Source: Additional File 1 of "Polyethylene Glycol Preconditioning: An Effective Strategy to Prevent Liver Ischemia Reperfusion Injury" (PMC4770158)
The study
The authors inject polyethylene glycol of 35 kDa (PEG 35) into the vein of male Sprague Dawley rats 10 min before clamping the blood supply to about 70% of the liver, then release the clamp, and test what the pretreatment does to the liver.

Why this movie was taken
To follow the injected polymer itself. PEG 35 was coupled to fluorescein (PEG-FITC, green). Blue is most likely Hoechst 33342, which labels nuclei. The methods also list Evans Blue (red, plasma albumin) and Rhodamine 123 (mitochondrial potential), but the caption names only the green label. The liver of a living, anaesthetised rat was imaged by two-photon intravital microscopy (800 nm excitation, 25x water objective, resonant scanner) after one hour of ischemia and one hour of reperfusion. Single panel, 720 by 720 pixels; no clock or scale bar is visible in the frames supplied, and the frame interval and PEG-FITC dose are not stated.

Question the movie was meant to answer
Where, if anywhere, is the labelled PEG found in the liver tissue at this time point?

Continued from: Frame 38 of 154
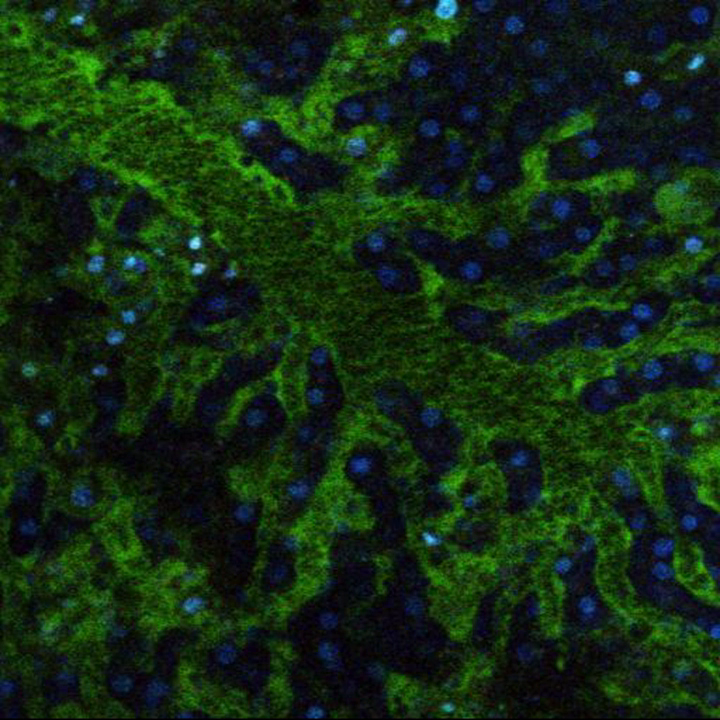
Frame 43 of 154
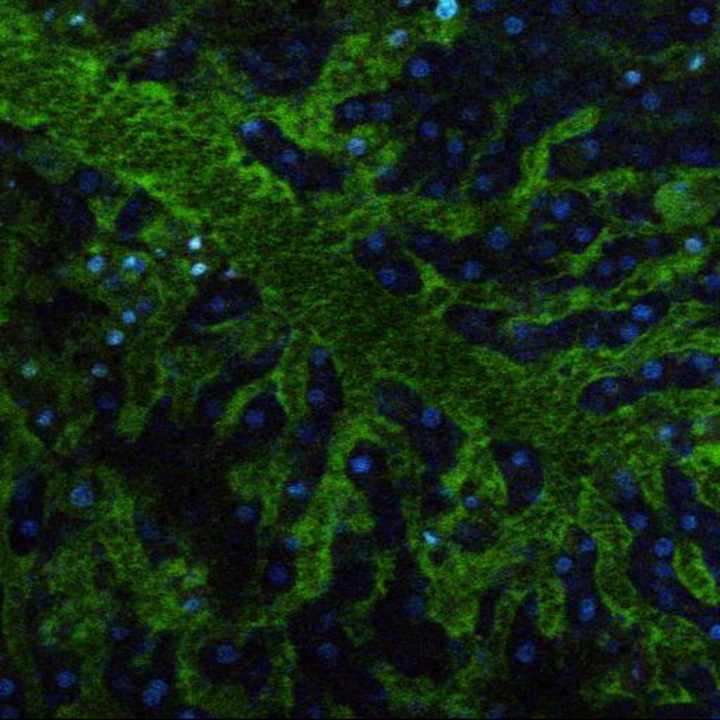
Blood is probably still streaming from the sinusoids into the venule while this part of the liver stays close to one depth. Hepatocyte nuclei around the junction and in the upper plates hold their places, yet the streaks and small unlabelled spots in the labelled channels rearrange, as expected if red cells keep displacing plasma. Only at the last frame do the lowest plates change: several nuclei there are exchanged and the elongated bright nucleus dims, probably the start of another breath-driven shift.

In the upper venule, the contrast between lumen and wall bands fluctuates from frame to frame although the nuclei beside that stretch are unchanged, and both bands persist. A fixed endothelial coat would not by itself explain this; a shifting balance of plasma and red cells fits better. The looped sinusoid keeps its labelled margins, so local retention at the endothelium or in the space of Disse remains open there.

Plates bordering the junction still exclude the polymer, and the rounded cell remains labelled, with no visible spread into its neighbours. The hazy patches also keep their grain, again unlike flowing plasma.

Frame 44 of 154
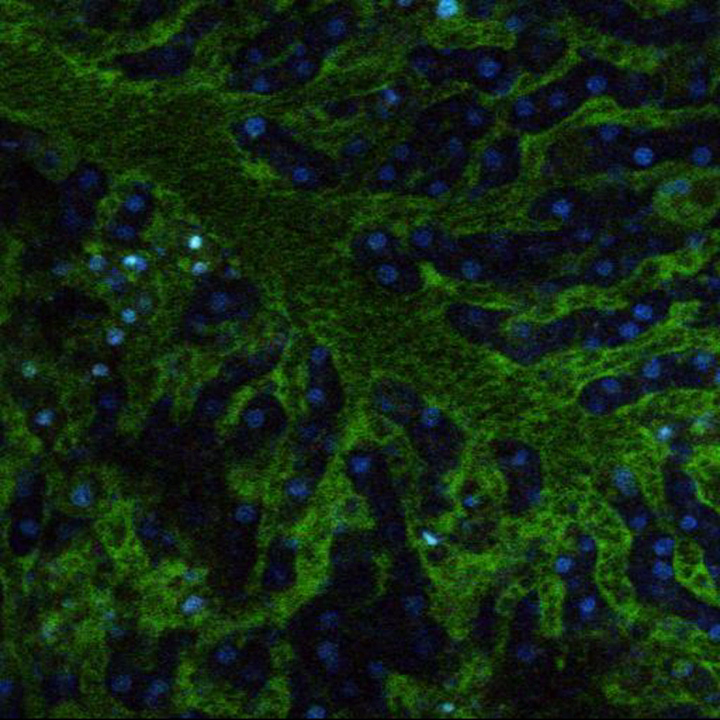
The liver is most likely carrying on the breath-driven shift, which has moved from the lowest plates to the upper ones and exposes a layer where these are cut cleanly. Hepatocyte nuclei in the upper plates are exchanged together in one frame while the lower cords are back in place, so the sharp PEG-FITC dimming in the upper venule is not clearance.

Broad labelled patches among the upper plates have given way to crisp, unlabelled hepatocyte cords with narrow labelled sinusoids between them. The patches therefore belong to one layer. At rest they never showed the reshuffling seen in perfused sinusoids, so they are not simply flowing sinusoids at another depth; stagnant blood, uptake or leaky injured tissue confined to that layer all remain possible. The venule also loses most of its wall bands, keeping one short patch beside a plate, which again argues against an even coat of polymer on its endothelium.

In the lower sinusoids, unlabelled spots form a honeycomb within the label, probably red cells packed in plasma. The rounded cell now has a paler interior inside a labelled rim, so its polymer is uneven with depth and simple diffuse filling looks less likely.

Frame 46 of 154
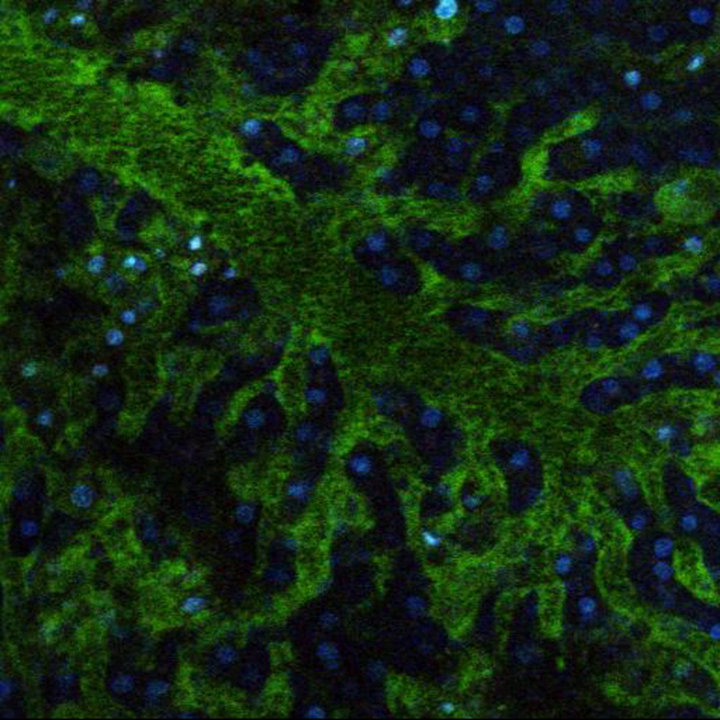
The liver has probably returned from its breath-driven shift: hepatocyte nuclei in the upper plates go back to their earlier places while the lower cords keep theirs. PEG-FITC recovers in the upper venule, and the broad labelled patches reappear between those plates with the same grain as before the shift. Material that holds its pattern through a breath is fixed in place: stagnant blood, labelled cells or leaky tissue rather than perfused sinusoids. The venule's wall band also returns, broad and ragged beside one plate, which looks more like plasma between blood cells than a thin endothelial coat.

In the lower sinusoids the honeycomb of unlabelled spots rearranges, although the hepatocyte nuclei alongside have not moved. Fixed structures should not change this way, so the spots were probably red cells.

The rounded cell again looks nearly evenly filled, so its rim was probably depth-dependent and does not decide between uptake and membrane damage. The bright nuclear cluster stays put.

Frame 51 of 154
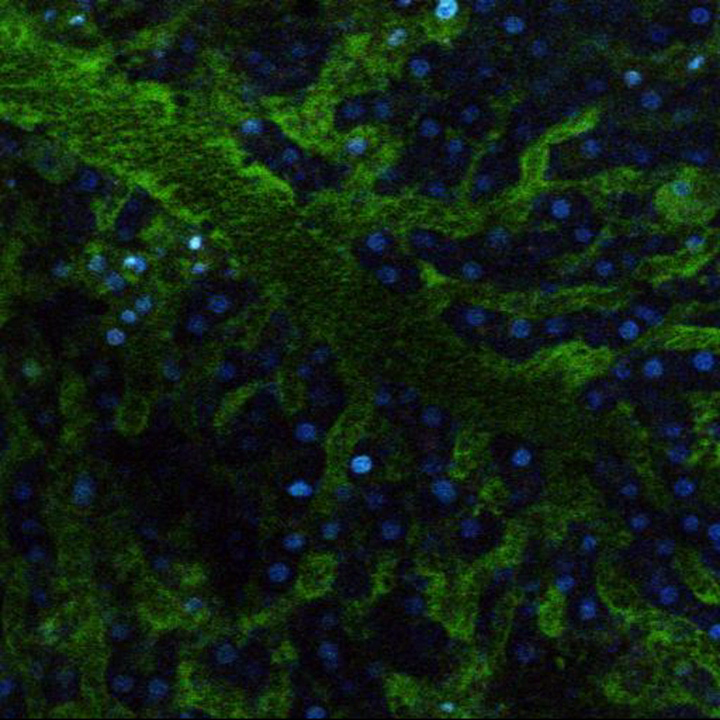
Blood probably keeps moving through the sinusoids while the liver holds its depth, until another breath-driven shift carries the lower venule and its plates to a new layer. Before the shift, hepatocyte nuclei stay fixed while unlabelled spots in the lower sinusoids rearrange, as red cells would. This is the seventh shift, and they have come at an even spacing of about 4.6 distinct images, each lasting under half an image. Such regularity makes breathing or ventilation the likely driver rather than chance movement.

The shift exchanges nuclei below the venule together while many upper ones stay put, so the abrupt PEG-FITC dimming there is not clearance. The new layer resembles one seen during an earlier shift: a labelled fan again marks a sinusoid's mouth and fades into the darker venule, and a very bright hepatocyte nucleus reappears in an unlabelled cell. The liver thus probably revisits similar depths, and the fan's return fits steady inflow of plasma-rich sinusoidal blood mixing into the venule. The rounded cell remains labelled, without visible spread to its neighbours.

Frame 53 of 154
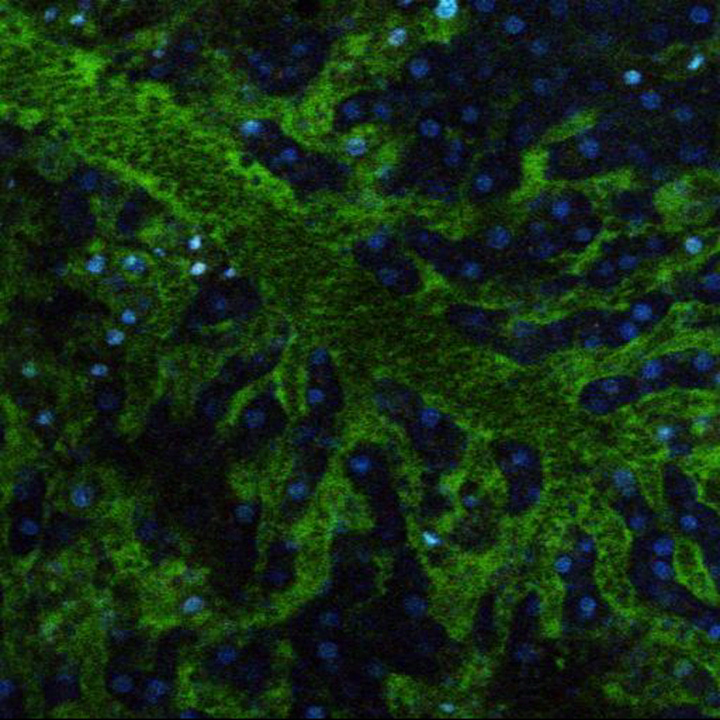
The liver has probably settled back from the breath-driven shift, and the sinusoids again open into the venule from both sides. Hepatocyte nuclei around and below the junction are exchanged together while those in the uppermost plates and lowest cords mostly stay. PEG-FITC returns to the lower venule, so its dimming was not clearance. The elongated bright nucleus is back, and the very bright hepatocyte nucleus looks ordinary again.

At one blunt plate end, label is stronger where two sinusoids pass on either side and fades into the venule core. This fits plasma-rich streams joining before they mix, though retention at the margin could add to it. It also qualifies my earlier point that plate ends lack a labelled rim: some have one.

Two small round unlabelled spots notch the upper venule's wall band. One has held the same place since the first frames and shows no distinct nucleus of its own, so it is something stuck in or on the wall; the other is new and could be a blood cell in marginal plasma. The looped sinusoid keeps its labelled edge while a neighbour is filled with honeycombed label, so packing of red cells probably differs between sinusoids. Hepatocytes beside them still exclude the polymer.

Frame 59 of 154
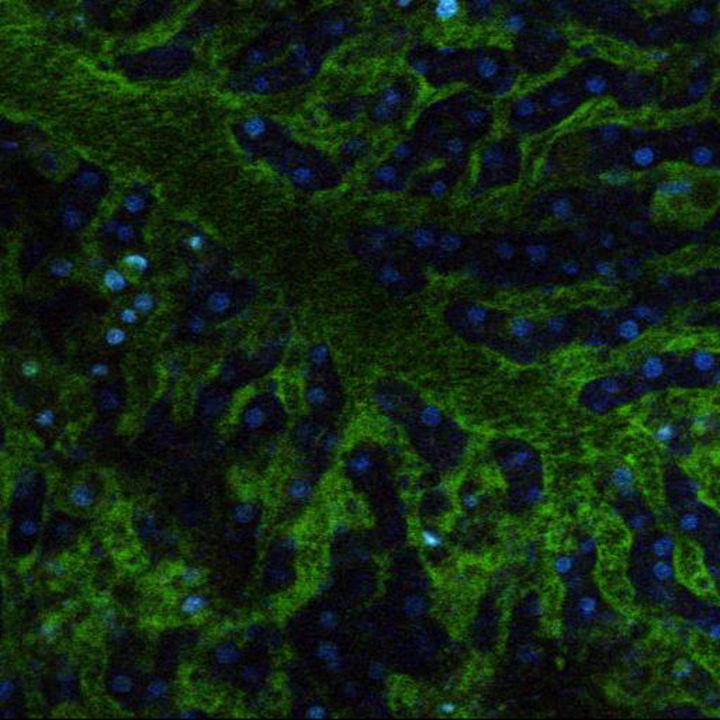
The liver holds its depth for most of this interval, then another breath-driven shift probably carries the venule and the plates above it to a new layer. Hepatocyte nuclei there are exchanged together in one frame while the lower cords keep theirs, so the dimmer venule is not clearance. Crisp upper cords with narrow sinusoids replace the hazy patches, as in an earlier shift. Until then the patches had kept their grain while the venule's label reshuffled, so they remain fixed label confined to the resting layer, not perfused sinusoids.

Before the shift, the venule's wall band changes outline beside fixed hepatocyte nuclei, as marginal plasma would. One unlabelled spot in it persists while its neighbour fades, so the first may be an adherent blood cell or part of a wall cell, and not every such spot is a passing red cell.

The crescent-shaped nucleus returns in the cluster beside the venule, now curving around a small labelled area. A Kupffer cell holding polymer, or an endothelial nucleus bordering plasma, could produce this. Its reappearance with the plane argues against newly formed apoptotic chromatin. The rounded cell remains labelled.

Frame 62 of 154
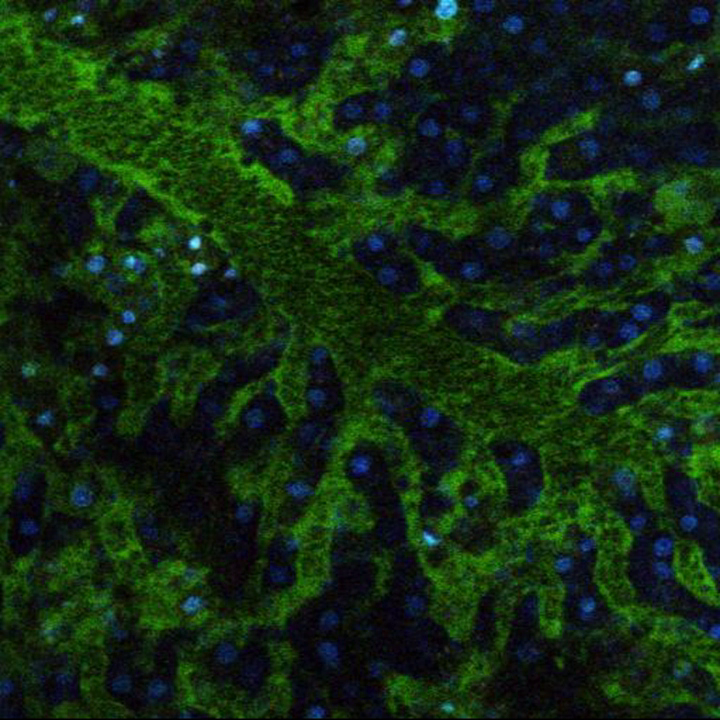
The liver has probably settled back from the breath-driven shift. Hepatocyte nuclei around the upper venule are exchanged together while the lower cords keep theirs, and PEG-FITC recovers in the upper lumen, so the dimming was again depth, not clearance.

The two walls now differ. One carries a narrow labelled band that thins along the vessel, the other a broad, ragged band that ends bluntly beside a plate. A freely flowing plasma layer would more likely fade gradually, so plasma sheltered at a sinusoid's mouth or polymer held locally at the wall is possible, although the band may simply leave the plane there. A small unlabelled notch again sits where this band meets the plate, which fits an adherent or wall cell better than a passing red cell.

The crescent-shaped nucleus is gone and the second compact nucleus is back at the venule wall, so both reflect depth, and whether the crescent belonged to a Kupffer cell stays open. The rounded cell remains labelled, and most hepatocytes still exclude the polymer.

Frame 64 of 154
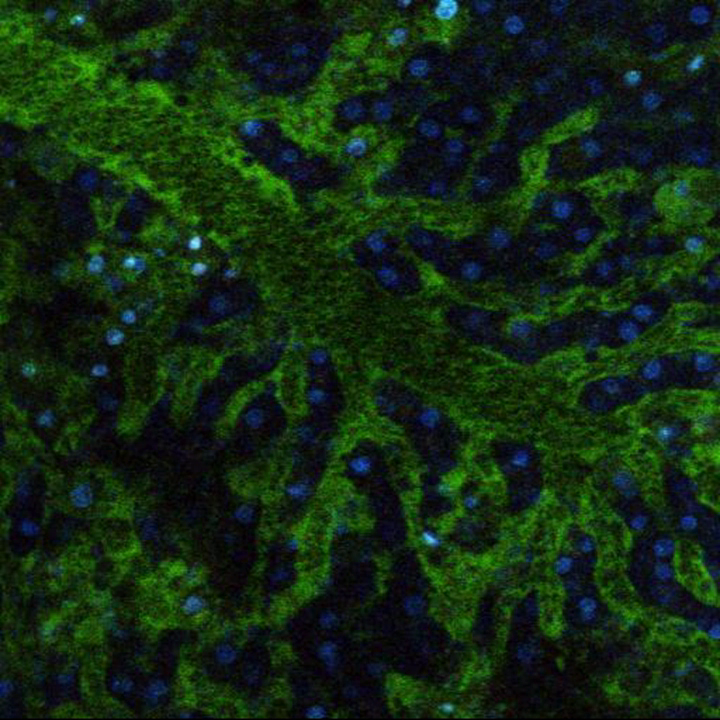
Plasma and red cells are probably still being reshuffled where sinusoids drain into the venule, while the liver stays close to one depth. Nearly all hepatocyte nuclei hold their places, but a labelled streak along one blunt plate end gathers at its tip and then thins out. Polymer fixed to the endothelium should not move this way, whereas plasma streaming between red cells would.

The venule's wall bands change too. The narrow one becomes ragged and broken, and the one that ended bluntly now tapers. That weakens my last suggestion of polymer held locally at the wall and favours marginal plasma, although slight depth drift may contribute.

Small round unlabelled spots at the venule's upper edge and beside a nearby plate stay where they have been since the first frames, with no Hoechst-stained nucleus in them. They are fixed, so passing red cells are excluded; stuck red cells, or lipid droplets or vacuoles in cells at the wall, remain possible. The hazy patches also keep the grain they began with. The rounded labelled cell keeps its polymer, and most hepatocytes still exclude it.

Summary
After ischemia and one hour of reperfusion, this rat liver still carries moving blood, but not everywhere that PEG-FITC is found. In a broad vessel, probably a central venule, and in many sinusoids joining it, streaks and unlabelled spots rearrange from image to image beside fixed nuclei, as red cells displacing plasma would. Hazy patches between the upper plates, beside the bright nuclear cluster and in the lower tissue keep the same grain from frame 1 to 64, so their label is not flowing. At the resting depth roughly two fifths of the labelled area is fixed in this way, depending on the threshold. Flow direction and speed are not shown.

Shifts that exchange hepatocyte nuclei in part of the tissue (frames 6, 12-14, 21, 27-29, 36, 43-44, 51, 58-59) come every 4.5 to 4.7 distinct images, last about 0.4 of an image, and always return to the same resting depth. That regularity makes breathing or ventilation the likely cause, and the label dims and recovers with it. PEG-FITC and Hoechst signals both fall by about 14 to 18% over the sequence, mostly in its first few images, in flowing and fixed regions alike, so this is more likely bleaching or another imaging effect than clearance. I see no spread into hepatocytes and no cell recruitment. There is no clock, and the 154 frames hold only 39 distinct images: from frame 67 the sequence repeats, so later frames add no later time.

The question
The movie answers partly. Labelled PEG is in the venule and sinusoids, often stronger at their margins (frames 1, 14, 31, 46 and 64), and also in fixed, granular patches outside the visibly perfused channels. Most well-defined hepatocytes exclude it, most clearly at frames 29 and 44, although one rounded cell stays strongly labelled throughout and a paler rounded cell lies by the upper venule.

It does not settle whether polymer coats the endothelium, enters the space of Disse or stays in cell-poor plasma. The looped sinusoid's brightest rim stays much steadier than its lumen, which fits retained polymer or a constant plasma layer; the broad venular bands fluctuate with the lumen, which favours plasma there. No endothelial marker, inert plasma tracer or unlabelled control is identified, and released fluorescein or autofluorescence could contribute.

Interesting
First, the fixed patches. They could be sinusoids where blood has stopped, injured tissue that leaks, or cells that took up polymer. Perfusion failure is known after hepatic reperfusion, with about 29% of sinusoids not perfused in one mouse study with longer ischemia and reperfusion (PMC9808741). I am confident that the label is fixed, not of the cause. Labelled red cells, a fresh plasma tracer, propidium iodide and a sham liver would separate these.

Second, one rounded cell stays labelled among hepatocytes that exclude PEG. It could be an injured hepatocyte with a leaky membrane, or a cell that took up polymer. Endosomal and macrophage markers, propidium iodide and depth stacks would help.

Third, compact, strongly Hoechst-stained nuclei cluster beside the venule and hold position through frame 64, next to fixed label. They could be adherent leukocytes, Kupffer cells or dying cells; position alone cannot decide. CD45, CD68 and cleaved caspase-3 staining, with sham livers, would test this.

Fourth, label is often brighter in sinusoids and venular margins than in the venule core. Red-cell enrichment and light absorption in the core could explain this, or polymer retention at margins. I favour the first moderately for the venule and am unsure for sinusoids. Co-injecting a differently labelled inert dextran, labelling red cells, then flushing the liver with saline would show whether PEG alone remains.

